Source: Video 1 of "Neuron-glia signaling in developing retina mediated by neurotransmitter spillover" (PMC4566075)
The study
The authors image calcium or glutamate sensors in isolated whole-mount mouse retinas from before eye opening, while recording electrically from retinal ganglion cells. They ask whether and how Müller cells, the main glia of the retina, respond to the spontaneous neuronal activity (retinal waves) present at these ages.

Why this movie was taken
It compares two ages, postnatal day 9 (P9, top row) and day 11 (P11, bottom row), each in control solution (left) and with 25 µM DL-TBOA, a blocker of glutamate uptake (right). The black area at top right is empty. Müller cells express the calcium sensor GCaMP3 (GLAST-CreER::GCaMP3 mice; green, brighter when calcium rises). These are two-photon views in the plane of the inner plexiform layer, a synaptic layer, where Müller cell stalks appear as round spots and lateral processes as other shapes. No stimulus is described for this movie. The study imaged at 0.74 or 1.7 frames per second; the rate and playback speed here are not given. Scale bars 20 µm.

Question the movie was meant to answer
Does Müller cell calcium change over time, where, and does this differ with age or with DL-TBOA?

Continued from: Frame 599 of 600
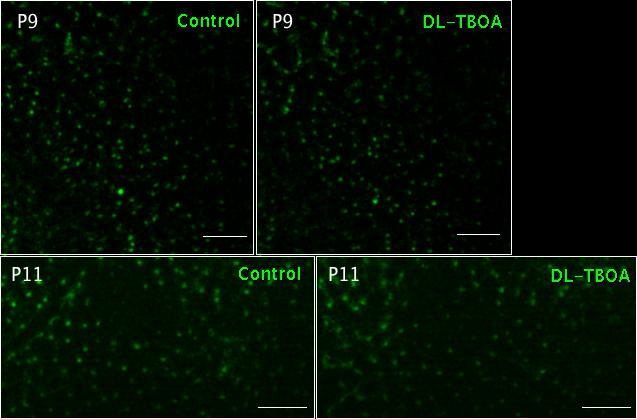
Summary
Müller glia span the retina, and their stalks and fine processes lie among synapses whose transmitter they can clear and sense. Here most cells rested at low calcium, interrupted by rises shared among scattered cells, each cell's lasting about three frames. P9 control had six, peaking near frames 64, 136, 241, 347, 425 and 510, in 6–17% of visible stalks. P9 DL-TBOA had two large ones (73, spreading from a lower cluster, and 267, without clear direction; 26–28%) and smaller ones near 86, 367, 464 and 516. P11 control had sparse ones near 153 and 411, each followed by a weaker group (166, 420). P11 DL-TBOA had clear rises at 91, 141 and 257 and faint groups near 124 and 193; its recording is only 300 frames long and repeats from 301, so later events there are replays. Single cells also signalled alone, one P9 control stalk from about 365 to the end. The recurring rises fit transmitter released by retinal waves, which are mainly cholinergic until about P10 and glutamatergic after (PMC4861735), but neurons were not recorded here. Quick recovery in DL-TBOA suggests that full uptake is not needed to end each signal, though 25 µM may block glial transporters only partly (PMC8806189).

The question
Yes, Müller cell calcium changes over time, in stalks and probably in lateral processes; the movie answers this part clearly (frames 63–77, 135, 257–271 and 425). It answers the age and drug parts only partly. At P9, shared rises occurred with and without DL-TBOA; the two largest were with it, but most of the others were small, so no consistent drug effect shows. At P11, control cells gave two clear, sparse responses in 600 frames (about 8–12% of stalks), DL-TBOA cells three in 300 frames, up to 37%. Among the same stalk positions in both P11 views, at most 19 rose together in control and 46 in DL-TBOA. This suggests that shared stalk responses are sparser at P11 and that hindering uptake makes them wider and more frequent. Later work agrees that fewer stalks join waves by P11–12, and that this drug raises both wave frequency and glial responses (PMC8806189), so more waves as well as more spillover could explain it. One field per condition, an unknown frame rate, a probable join in both control recordings at 300 and no neuronal recording leave the comparison, and the link to waves, unproven.

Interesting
1. The stalk bright at the end of P9 control sits at the same place in the shared field as the one bright when DL-TBOA begins, and the end of control matches the start of DL-TBOA best. If control was recorded first, one cell's long signal probably spanned both, so the drug did not start it. I am fairly sure of the position, less of the cause (store release, calcium entry or damage). Continuous imaging through drug addition, store depletion and a viability dye would test this.

2. The same stalks tend to respond. In P9 control, 31 took part at both 64 and 136, where about eight would be expected by chance, yet only one joined all six rises and two thirds of the sites joined none. Some glia may be reliably more responsive or closer to active synapses, although dim sensor could hide others. Moderately sure; map responses over many waves, then puff glutamate and acetylcholine evenly.

3. Long, thin processes in P11 control, faint at first, sharpened when the field shifted slightly around frames 134–145, so a change of focus is the likeliest reason they appear. The branch that brightened at about 430–443 rose and fell without such a shift, so that was probably a real calcium signal, in a glial process perhaps along a capillary. Fairly sure of the focus effect, unsure of the structure; image stacks with a calcium-insensitive label and a vessel dye.

